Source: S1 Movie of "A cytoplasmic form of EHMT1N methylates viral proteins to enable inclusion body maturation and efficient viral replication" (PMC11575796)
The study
The authors study how Sendai virus, an RNA virus that replicates in the cytoplasm, uses host proteins, in particular the lysine methyltransferase EHMT1. They focus on viral inclusion bodies, the cytoplasmic compartments where viral proteins gather and viral RNA is copied.

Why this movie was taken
It is part of the basic description of inclusion bodies in infected cells, with no inhibitor or gene depletion. Living HEK (HEK 293) cells were transfected with the viral nucleoprotein N fused to mCherry (mCh_N, red), used as a marker of inclusion bodies, and infected with a Sendai virus reporter that expresses EmGFP (green, marks infected cells). The caption lists both colours, but only red is evident in the first and last frames. The matching figure gives 48 h after infection. Live confocal imaging used a 63x oil objective; single panel, 46 frames, 512 by 512 pixels. The text says structures were followed over a few minutes; the frame interval and scale are not stated, and no clock or scale bar is printed.

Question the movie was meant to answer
How do the nucleoprotein-labelled structures in infected cells behave over minutes, in position, size, shape and number?

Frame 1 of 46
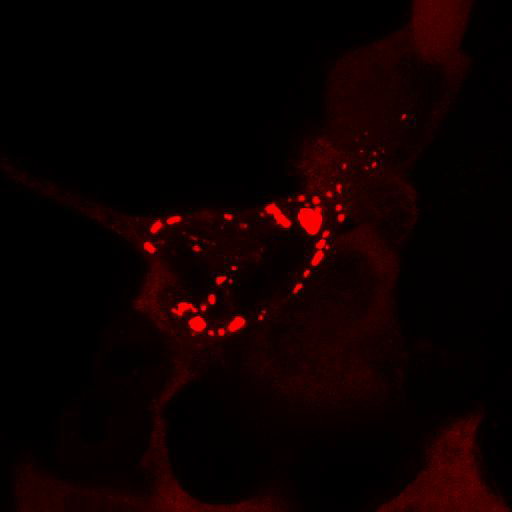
Sendai virus copies its RNA entirely in the cytoplasm. The nucleoprotein N coats the viral RNA, and the polymerase L, with its cofactor P, reads that N-RNA template. In related viruses, N and P together build inclusion bodies that often behave like liquid droplets, concentrating the replication machinery. Here mCh_N reports where N gathers, not RNA synthesis itself, and the movie asks whether these compartments stay put or move, meet, fuse and split over minutes.

The central cell already holds a mature population, as expected late in infection. N has condensed into dozens of bodies, from barely resolved specks to a few large ones, while the cytoplasm between them is nearly dark, so most of the tagged N appears to be in inclusions. They line up in arcs around large N-poor regions, probably nucleus or organelle-filled space that confines them to thin cytoplasm. Some are rounded, but others are rod-like or lobed, including an irregular cluster beside a round body. These could be droplets caught touching, stretched by their surroundings, or less fluid assemblies; one frame cannot decide. Smaller puncta extend toward the adjoining upper cell, whereas other neighbours hold only diffuse mCh_N, perhaps because they are uninfected or at an earlier stage, which cannot be checked without visible EmGFP.

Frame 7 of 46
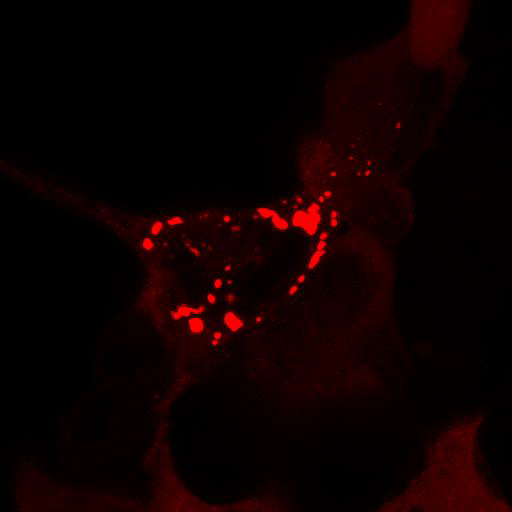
The inclusion bodies are mobile and deformable, but their overall arrangement in the cell persists. The largest N body gains lobes as a small neighbour from above closes the gap and becomes continuous with it, while the adjacent rod bends into a kinked shape. A small body likewise joins the irregular cluster, which now trails a thin tail. These look like fusions, although saturated signal and a single optical plane could make bodies that merely touch or overlap look joined.

One large lower body changes from elongated to nearly round and then stretches along a different axis, so part of the shape change may be rotation or out-of-plane movement. The lobed body has not yet become round, which suggests slow, viscous relaxation or incomplete merging. Two small bodies beside the lower one move outward and realign, perhaps carried by cytoskeletal or cytoplasmic movement. The right-hand arc does not move as one block: its two lowest bodies slide away from the rest and close about a quarter of the distance between them, while the rod above hardly moves. The adjoining cells drift only slightly, so shared drift can explain part of this displacement but not the sliding.

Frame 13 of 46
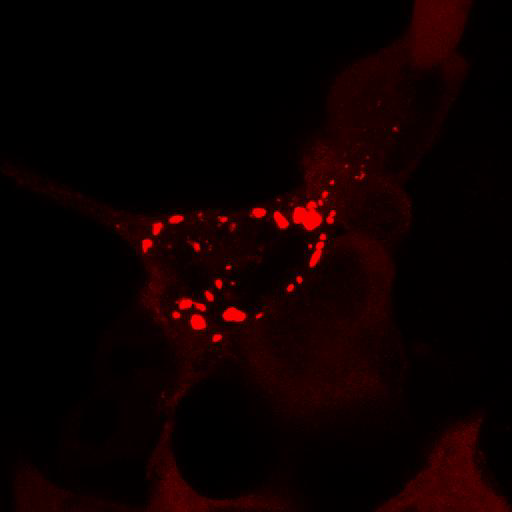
Inclusion bodies now separate as well as join, so their number reflects a balance between the two. The kinked rod thins at its bend and parts into two bodies around frame 10; they then move further apart, and the upper-left piece becomes a compact oval. The irregular cluster also breaks up, releasing a rounded body at its outer end and then a short, tapered piece from its tail. By contrast, the two small bodies beneath the large lower ones merge within about two frames and remain one compact body, the clearest coalescence so far. Two puncta beside the largest body also meet, forming a thin bar by about frame 9 that shortens slowly and still shows its two halves.

Rounding after separation fits a deformable, liquid-like material, probably pulled apart by cytoskeletal or organelle movement, although bodies that were only adhering could separate in the same way. That weakens the earlier reading of the cluster's join as fusion. The largest body keeps its deep notches, and its upper lobe is still distinguishable, so its merger also looks incomplete. The large lower body lengthens sideways, without visibly dividing.

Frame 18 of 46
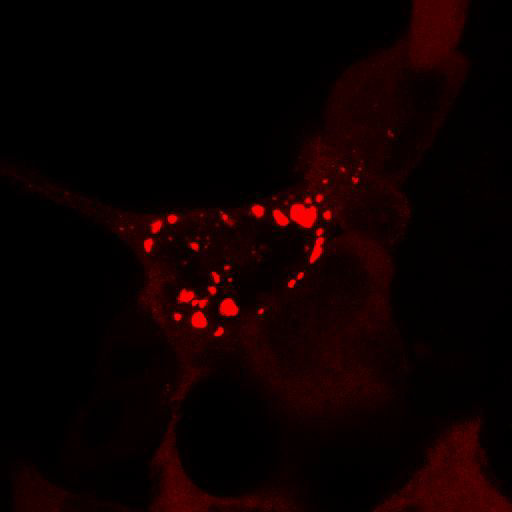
Surface tension now seems to dominate in several inclusion bodies. The large lower body, stretched sideways at frame 13, becomes compact and nearly round by frame 16 and stays so. Two elongated bodies along the upper edge of the cell also round up. Shortening without division fits a viscous liquid relaxing once a pulling force eases, although rotation in a single optical plane could contribute.

One coalescence appears to finish: the bar formed by the two puncta beside the largest body loses its constriction, becomes a short oval by frame 16 and a single round body by frame 18. Contact, bar and sphere follow one another as expected for droplets, and the roughly nine frames from first bar to sphere are slower than the two-frame merger beneath the lower bodies. In the right-hand arc, the rod is continuous with the small body above it but remains elongated, perhaps held by the narrow cytoplasm. The tapered piece shed by the cluster splits into two by frame 15, and these later touch again.

The largest body becomes smoother but keeps a notch, while a small body now sits separately above it, so the earlier upper-lobe join may have been only contact.

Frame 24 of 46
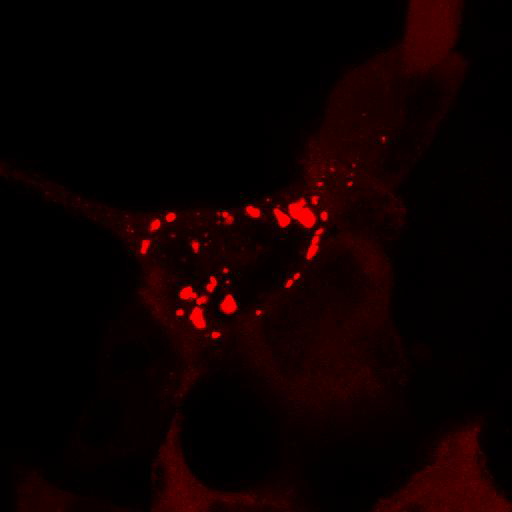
Contact between inclusion bodies is proving reversible at some sites and lasting at others. In the right-hand arc, the rod and the small body above it come apart into a row of beads around frames 20 to 22, most clearly at frame 21, then press together again by frames 23 to 24, so the join reported at frame 18 was probably only contact. The small body above the largest one again becomes continuous with it.

Near the irregular cluster, two bodies close their gap over about three frames and form one lobed body, a likely fusion still in progress. The tapered fragments briefly bridge the cluster to the body below, which then lengthens toward them; it may have absorbed one, since only one clear fragment remains.

Rounding was also temporary: the large lower body is now teardrop-shaped. N-rich material that relaxes and then deforms again fits viscous droplets repeatedly pulled or squeezed, probably by the cytoskeleton or organelles, although changes in focal plane could contribute.

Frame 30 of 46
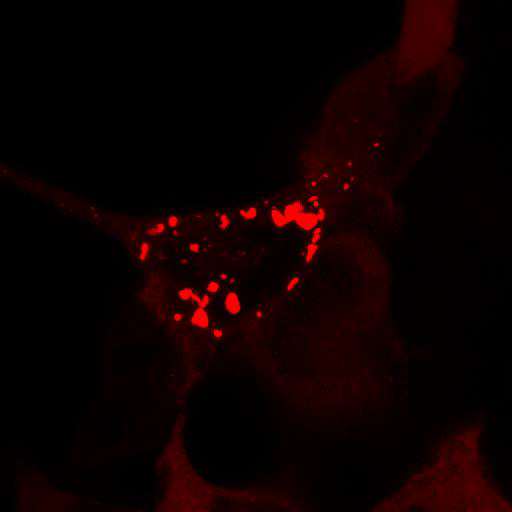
The inclusion bodies are both finishing mergers and being drawn out. The lobed body beside the irregular cluster, flagged as a likely fusion, becomes compact and nearly round by frame 30, which strengthens that reading. In the lower part of the right-hand arc, two beads become one short rod by about frame 27 and stay joined but do not round up, perhaps held by the narrow cytoplasm there.

The largest N body becomes continuous with its elongated neighbour around frames 26 to 27. The pair then spreads into a notched band rather than a sphere, so either relaxation is slow or the bodies only adhere.

Below the cluster, a tapered fragment remains distinguishable, so its suggested absorption at frame 24 was probably only contact. By frame 30, N-rich material forms a thin, branched bridge from cluster to lower body, which has become shorter and broader. Such a strand suggests viscous material under tension, probably from the cytoskeleton or organelles, although touching bodies could look similar.

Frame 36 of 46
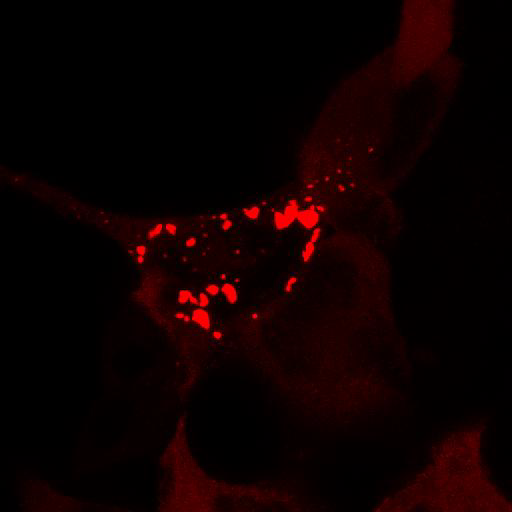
The inclusion bodies are now mostly coming apart at their narrowest points. The bridge between the irregular cluster and the body below persists to about frame 32, when the lower body is drawn toward it in a point; the link then breaks, and by frame 34 a separate fragment lies above a more compact lower body. Such retraction fits viscous, N-rich material whose neck fails under tension, although loss of simple adhesion remains possible. A second small body appears beside the lower one, perhaps shed from it or entering the focal plane.

At the cell's left edge, a rod resolves into two beads that remain close. The broad band around the largest body develops a waist, but not where the elongated neighbour joined it. The waist lies within the former largest body: its upper lobe stays broadly continuous with the neighbour, while the rest forms a rounder body to the right. The earlier join therefore holds, and the largest body itself is narrowing toward division.

The large oval body right of the cluster stays in place until about frame 33, then shifts upward and bends beside a smaller neighbour without clearly merging, a local movement that suggests cytoskeletal or organelle forces. Small N puncta in the thin process at the left travel toward the cell body.

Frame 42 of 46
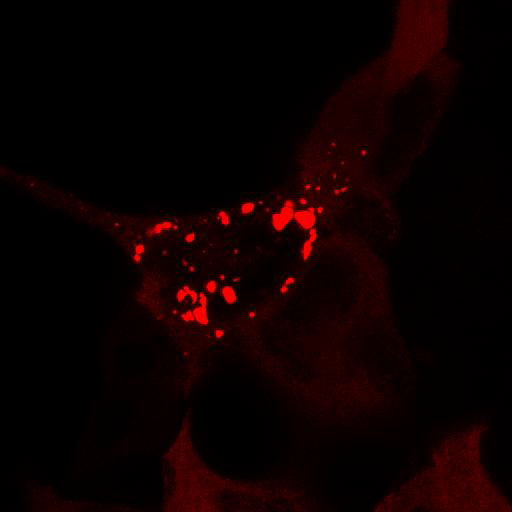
Separation has given way to renewed joining near the irregular cluster, so these N-rich compartments can meet again after parting. The fragment that broke free above the lower body by frame 34 stays distinct until about frame 39, then becomes continuous with it around frames 40 to 41. Small bodies beside the lower one also close up against it. The result is tall and lobed, so contact or early fusion is more certain than complete mixing.

The irregular cluster opens into an arch around an N-poor space, perhaps bending around a vesicle or organelle, although a chain of adhering bodies could look the same. The oval body to its right straightens and shortens while separating from its smaller neighbour. At the cell's upper left, two bodies link into a thin, uneven band without rounding, whereas an angular body farther along that edge becomes compact.

The waist within the former largest body narrows almost to a gap around frames 39 to 41 and is slightly broader again by frame 42. The left mass, neighbour plus upper lobe, stays one body with about twice the neighbour's area at frame 24, and the right part is about a third smaller than the largest body was then. This looks like material changing partners, by fusion at one side and near-fission at the other. In the lower right-hand arc, the short rod constricts into two linked beads, so its earlier join may have been adhesion.

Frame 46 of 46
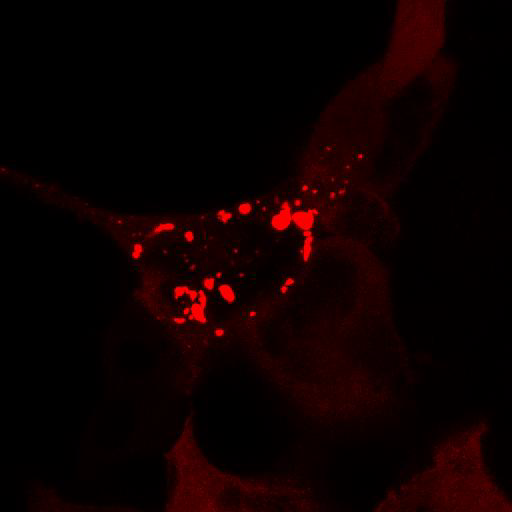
The smaller N bodies part and regroup once more while the overall arrangement of the inclusions holds. The clump beside the large lower body resolves into separate beads by frames 43 to 44, so its closing up at frame 42 was only temporary contact. Two outer beads then form a flat bar by frame 46. In the lower right-hand arc, the two linked beads separate at frames 43 to 44 and touch again by frame 45. The arch of the irregular cluster extends toward the tall lower body until they nearly enclose the N-poor space, which fits bodies wrapping around an organelle or adhering in a chain.

At the left edge, the paired beads become one short body, and the uneven upper-left band becomes smoother. The mass formed by the elongated neighbour and the upper lobe of the former largest body rounds up, which supports a true merger there, while a narrow junction still links it to the remaining right-hand part.

Over the whole movie, inclusion bodies shift locally, deform, join and separate, and some round up. Fewer separate bodies can be distinguished at the end than at the start, while their total bright area hardly changes, as expected if they gather rather than grow. This supports viscous, liquid-like compartments, probably moved by cytoskeletal or organelle forces. Many contacts reverse, however, and mCh_N alone cannot show whether their contents mix or replicate RNA.

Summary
Sendai virus nucleoprotein N coats viral RNA to form the template for viral RNA synthesis. In this infected cell, mCh_N is concentrated in dozens of cytoplasmic inclusion bodies, with little between them. Times are frame numbers because the interval is not stated.

From frame 1, the bodies lie in arcs around N-poor regions, and this layout lasts to frame 46. Within it they deform, join and part. Around frames 7 to 10 two small bodies merge and a kinked rod splits. Two puncta form a bar at frame 9 that is round by frame 18. By frame 16 a stretched lower body is nearly round, but it is teardrop-shaped by frame 24. A lobed body rounds up by frame 30. A thin N-rich bridge breaks around frames 32 to 34, and bodies at that site rejoin by frames 40 to 41. The largest body joins an elongated neighbour at frame 26, and that join lasts; the largest body then narrows through its own middle, so that one lobe stays with the neighbour and the rest hangs on by a thin junction. This fits viscous, liquid-like compartments probably worked on by cytoskeletal or organelle forces.

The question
The inclusion bodies are dynamic, but mostly locally. They shift over short distances while the overall arcs persist (frames 1, 24, 46). They stretch, bend and round up (frames 13 to 24), and change in size by joining and separating (frames 7 to 18, 24 to 36, 40 to 46). The number of separately resolved bright bodies in the cell falls from about 26 in the first frames to about 18 to 20 after frame 25, while their total bright area stays within about 5%. Material is therefore gathered rather than gained. When touching bodies are divided by shape, the fall is only from about 32 to 28, so much of it is contact and clustering rather than proven fusion.

The movie answers the question partly. Position and shape changes are clear. True fusion and fission are less certain, because saturated signal and one optical plane can hide gaps, and many contacts reverse. Rates and real sizes cannot be given without interval and scale, and only one cell is followed well.

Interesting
1. Neighbouring cells with strong diffuse mCh_N form no visible inclusions, although their diffuse signal is about twice that between the inclusions of the infected cell. N abundance alone may be insufficient, with infection or P also required; in the related parainfluenza virus 3, N with P is the minimal requirement [PMC9524669]. The observation is clear, apart from differences in cell thickness; the cause is uncertain. Test: EmGFP imaging, then N titration with and without P.

2. From about frame 12, several small N puncta travel along the thin left-hand process, all toward the cell body and at similar speed. A punctum in the upper neighbouring region also approaches the inclusion-rich cell from frame 1 to 46, with roughly half of its movement shared with its drifting cell. These may be nucleocapsids or small condensates in transport; Sendai nucleocapsids move along microtubules with Rab11a vesicles [PMC2881874]. The similar speeds could also mean that the process's contents are drawn in together. Confidence is high for movement along the process and low for mechanism. Test: faster volume imaging with Rab11 and microtubule labels, and nocodazole.

3. The irregular cluster nearly encloses an N-poor space (frames 42 to 46). N-rich material may wet an organelle, which would also slow rounding; rabies virus inclusions deform around crossing bubbles thought to be vesicles [PMC5498545]. Confidence is low, as adhering bodies could form a ring. Test: membrane markers, correlative electron microscopy and photobleaching.

